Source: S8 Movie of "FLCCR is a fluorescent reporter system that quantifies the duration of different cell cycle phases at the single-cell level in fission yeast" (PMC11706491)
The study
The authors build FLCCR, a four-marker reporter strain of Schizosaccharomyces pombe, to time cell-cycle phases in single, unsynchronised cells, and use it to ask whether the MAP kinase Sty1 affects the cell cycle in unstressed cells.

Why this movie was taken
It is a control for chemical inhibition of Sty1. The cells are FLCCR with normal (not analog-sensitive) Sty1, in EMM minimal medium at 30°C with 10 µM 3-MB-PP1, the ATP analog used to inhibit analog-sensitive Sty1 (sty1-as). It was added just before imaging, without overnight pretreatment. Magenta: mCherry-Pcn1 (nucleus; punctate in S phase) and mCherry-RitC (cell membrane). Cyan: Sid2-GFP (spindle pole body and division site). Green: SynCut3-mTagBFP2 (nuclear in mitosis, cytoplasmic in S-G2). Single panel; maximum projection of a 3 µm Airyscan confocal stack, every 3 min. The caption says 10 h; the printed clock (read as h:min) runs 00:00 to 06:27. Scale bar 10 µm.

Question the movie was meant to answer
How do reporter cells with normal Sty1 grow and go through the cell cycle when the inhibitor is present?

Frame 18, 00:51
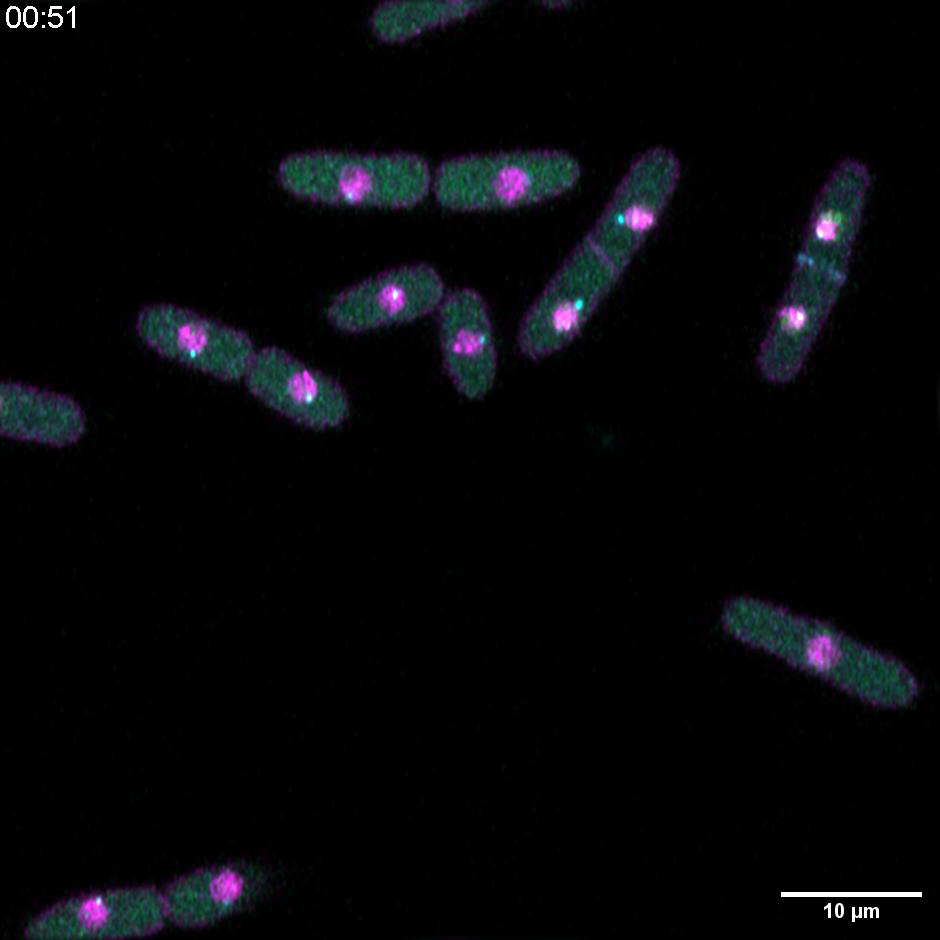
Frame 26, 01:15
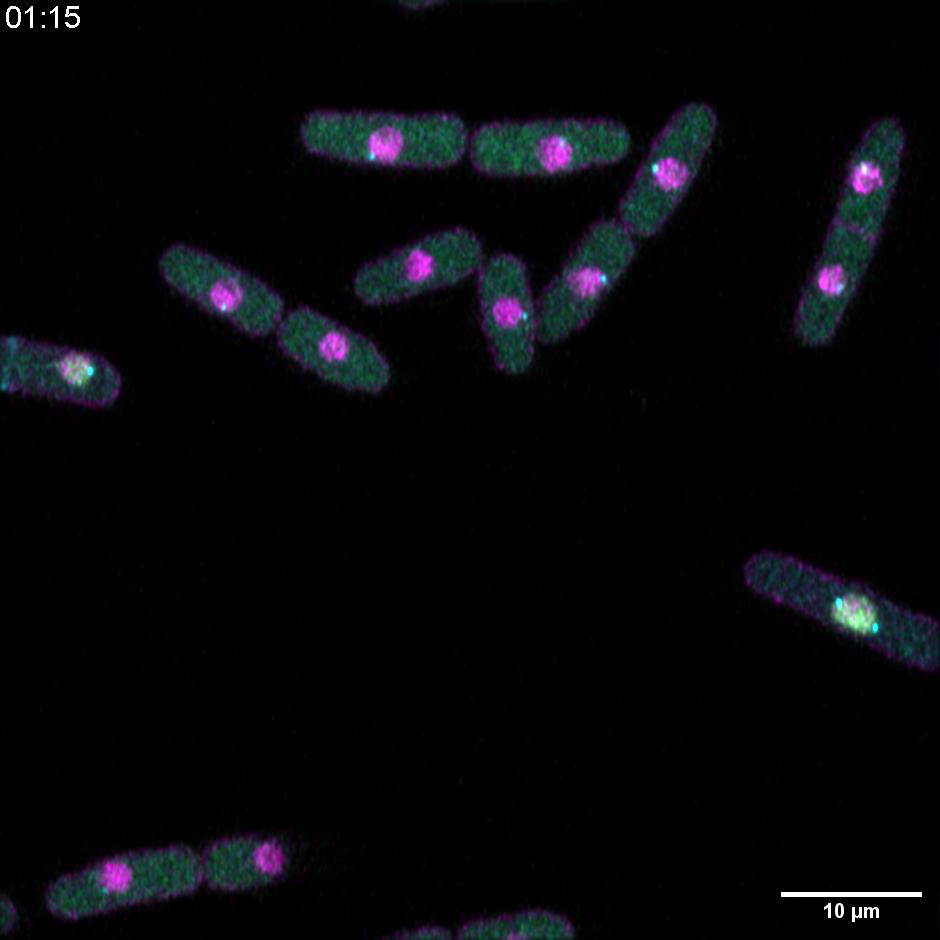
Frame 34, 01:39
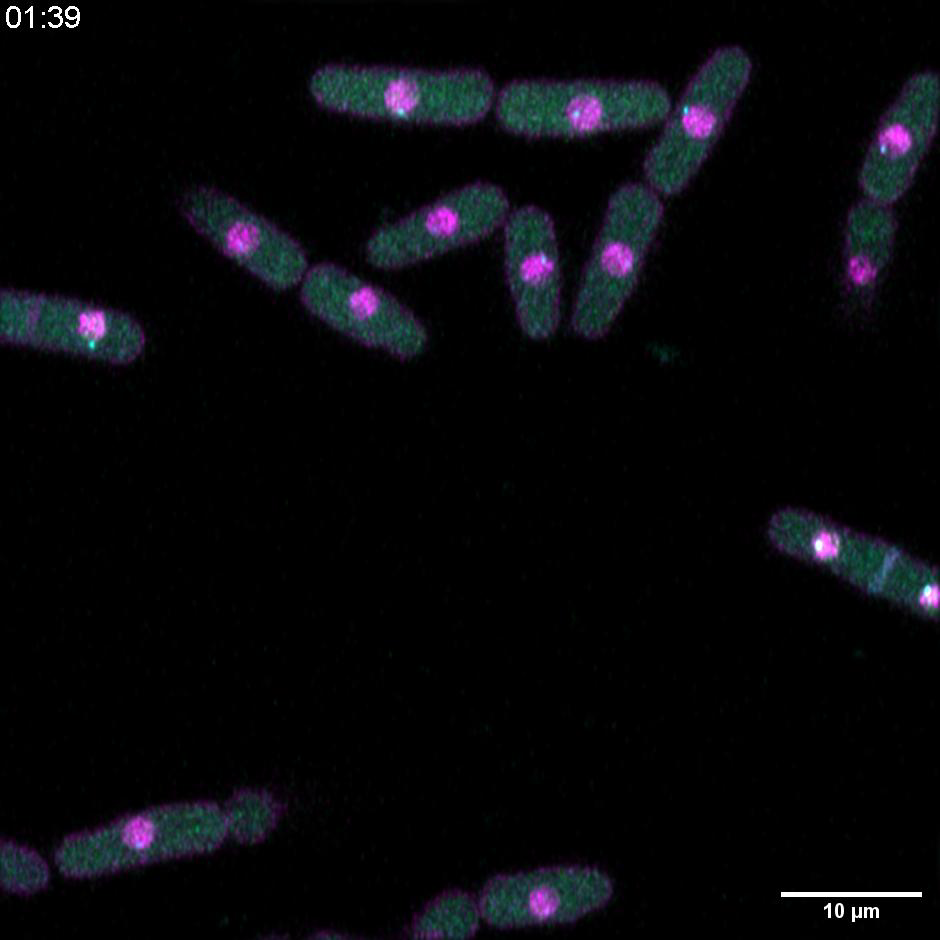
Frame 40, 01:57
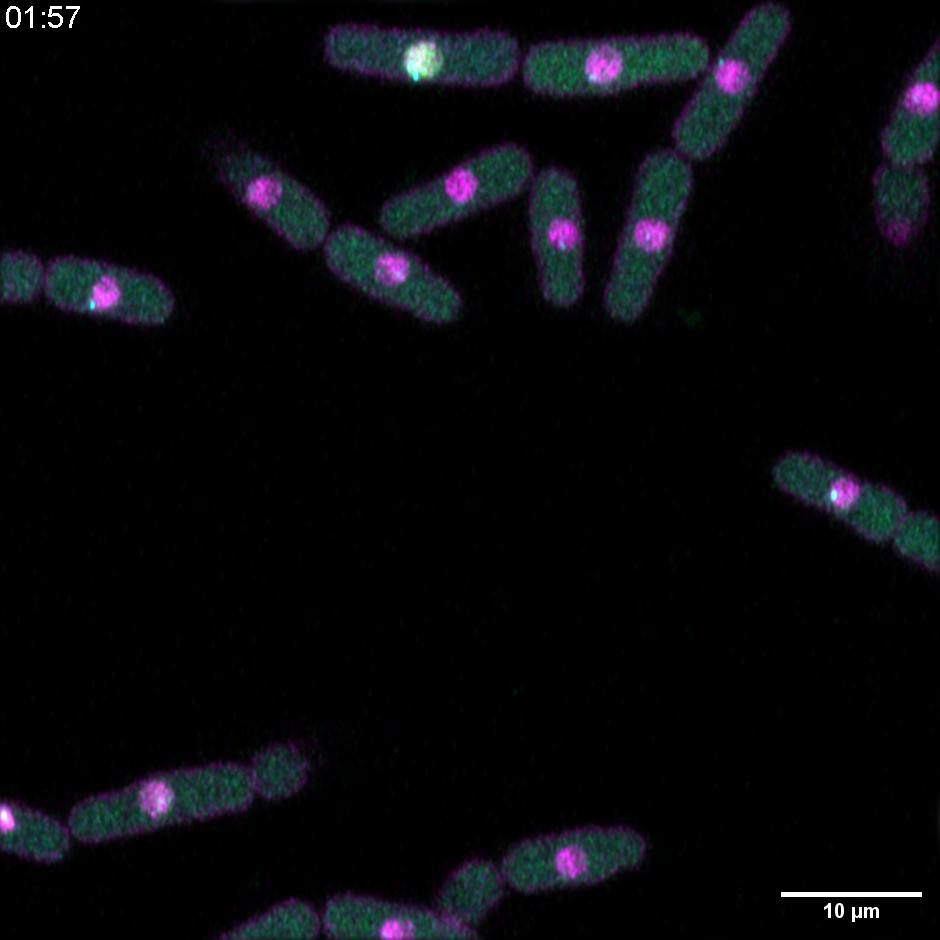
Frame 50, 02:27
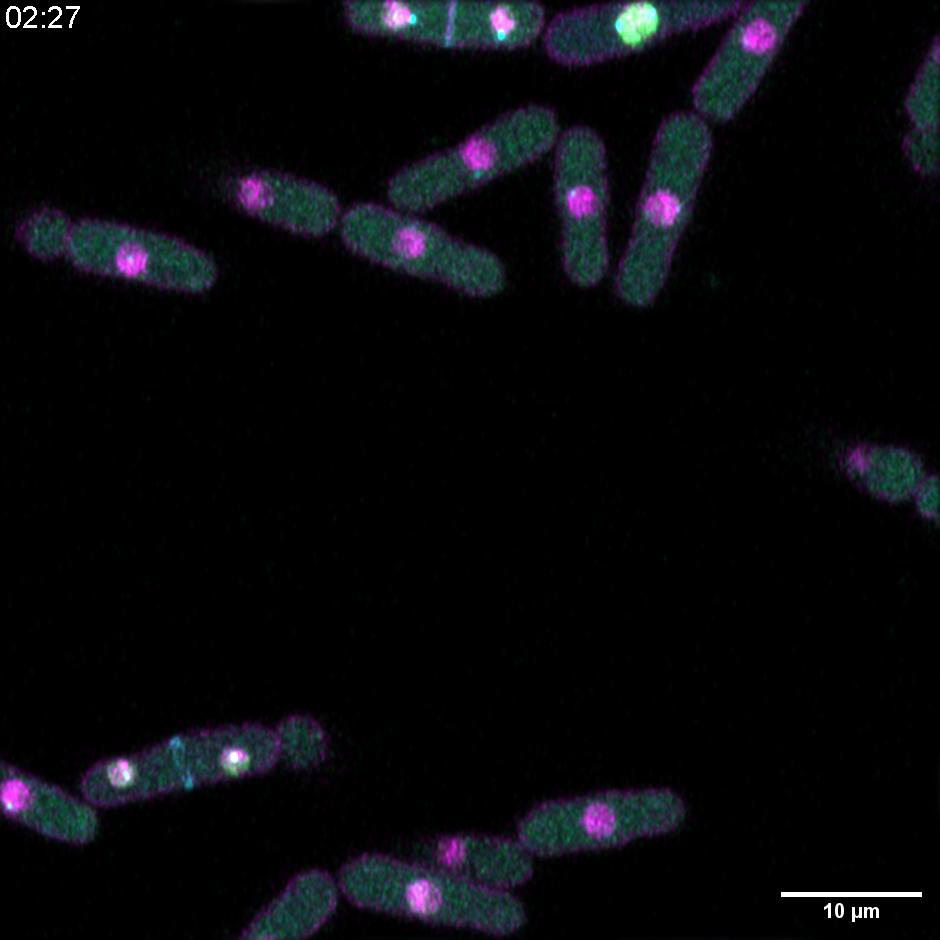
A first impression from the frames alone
Anaphase-to-anaphase intervals look shorter in the second recorded generation. Following cells by position through the sheets, first-generation intervals are long. The anaphase cell of 00:00 gives the diagonal cell (anaphase about 03:36) and the upright cell (about 04:12), so at least 3.6 and 4.2 h. The early-mitotic cell (about 00:06) gives cells in anaphase at about 03:03 and 03:36, and the field-edge cell (about 01:12) gives one at about 03:57. Second-generation intervals are mostly about 2.2-3 h: the upper-left daughters at about 06:12-06:15 after 03:57, a daughter of the upright cell at 06:27 after 04:12, and the right-edge daughter importing SynCut3 at 06:27 after anaphase near 04:33. Mitosis itself takes a similar time, so the shortening must lie mainly in interphase. Inference: later mothers are longer, so their daughters are born larger and need less growth, or cells are recovering from handling. Progressive light or drug toxicity would predict the opposite. The end of the movie hides long second-generation cycles, but several sister pairs are complete.

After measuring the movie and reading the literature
Later-born cells cycle faster; cause not settled
In this one movie field, yeast cells born after about three hours reach their next division sooner than cells born earlier, but not in a clean step between generations, and mother size and time in the chamber rise together so neither can be named as the cause.

The reader saw cells in the inhibitor control movie divide faster in the second recorded generation. I registered the frames, tracked nuclei, dated anaphases from separating SynCut3-bright nuclei and checked lineages by eye.

What is seen is narrower. Only 3 of 7 early-born cells have really long cycles (213, 222, 255 min); the other 4 take 168-174, including the field-edge cell counted as long. All 6 cells born at 2-3.2 h still take 150-195 min, among them two second-generation sisters (180, 183) of a 174-min mother. Of 11 cells born later, 7 finished in 105-159 min and 4 were censored. Allowing for censoring, the slope is about -14 min per hour of birth time. This is a late drift in one field, not a step between generations.

The cause is untested in part. Size control is the leading candidate: the longest cycles come from the shortest mother, about 13.6 um, and across 13 mothers longer mothers have faster daughters (rho -0.79; lengths from checks, partly by hand). But length does no better than clock time (rho -0.94). Where mother length is matched at about 16.2-16.7 um, 2 of 2 early daughters took 171-174 min and 5 of 5 complete late ones 105-156. Time still adds after length. Newborn lengths were not measured, nor were mitosis and interphase separated. So I put size at about even odds, with settling-in after plating, alone or added, at about a third. Growth rate did not climb, which speaks against settling-in, but only 7 of 26 windows fall after 4 h.

The other movies divide. S1 without drug and S10 show no drop. S7 with DMSO has the same slope, though 11 of 13 late births are censored. In S12, 4 of 4 early cycles exceed 3 of 3 middle ones, then later ones lengthen again. Mother length has a negative slope in all four but passes a likelihood-ratio threshold in only one, narrowly. These tracks were automatic.

The paper's Fig 5 pools cycles for this condition (170.8 +/- 19.2 min, n=51) and does not split them by generation or birth size; S5 Fig, Figs 3 and 4 do not either. Both candidate causes are in print: birth length against elongation time and a lag after loading. What would be new, a time effect beyond size in this set-up, rests on 13 related mothers in one field and is not established. Many fields, with newborn length and clock time fitted together, would decide it.

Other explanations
1. A gradual settling-in after plating, fresh medium or acute drug, alone or on top of size (about 35%). For: points a-c above; same slope sign in S7 DMSO; first drop in S12; lag after loading reported in PMC5478097. Against: 6 of 6 cells born at 2-3.2 h still took 150-195 min; S1 and S10 show no drop between early and later births; elongation rate does not climb (coefficient -0.16 +/- 0.13 um/h per h). That growth test is weak: 26 windows, only 7 after 4 h, one of them negative, in a segmentation-limited set.
2. Right-censoring alone (about 7%). For: a cell born at 04:00 can only show a cycle up to 147 min; 4 of 11 late births are censored. Against: the Tobit slope remains.
3. Lineage swaps (about 5%). Main links checked; the tilting cell at frames 53-60 and the 159-min link are inferred; the cell lost and regained at frame 69 was excluded.
4. Drug-specific adaptation (about 3%). DMSO S7 has the same slope, S10 none. No movie isolates this.
5. Progressive toxicity: direction is opposite.

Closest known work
Nearest, opened in passages: PMC5478097. S. pombe division rates in a microfluidic device are stable except at first, from 'a lag in cell recovery from the slow-growing state' after loading. Same: early slow divisions in time-lapse. Different: their lag follows hours of crowding and is not related to birth length.
PMC3977849, opened in passages: birth length against doubling and elongation time in S. pombe lineages; elongation time is the dominant source of regulation. Same kind of relation, far larger n.
PMC6488275, opened in passages: size-dependent mitotic entry, Fantes plot gradient -0.85 in the model; cites Fantes 1977.
PMC6345630 and PMC3956294: search abstracts only, Cdr2 sizer.
Left as new: only the size of a residual time effect in this FLCCR set-up, which is not established.

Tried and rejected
Fully automatic lineage calling in the main movie: it missed splits (one false 306-min cycle) and made false ones, so the main movie was curated by hand; the other movies were not, and may hold such errors. Automatic mother length for cells touching a neighbour (18.4 um for the first anaphase cell, about 13.6 by hand): replaced; hand readings carry my judgement. Right-edge cell regained at frame 69 as a 198-min cycle: excluded as uncertain. First guess that the cell surfacing at frame 113 is the sister of the 105-min cell: rejected, that sister's tip is still visible. Lengths outside 12.5-20 um in other movies: dropped. Earlier headline that bigger newborns explain most of the drop: withdrawn, since the length-matched comparison goes against it. A check gave no output and was redone.

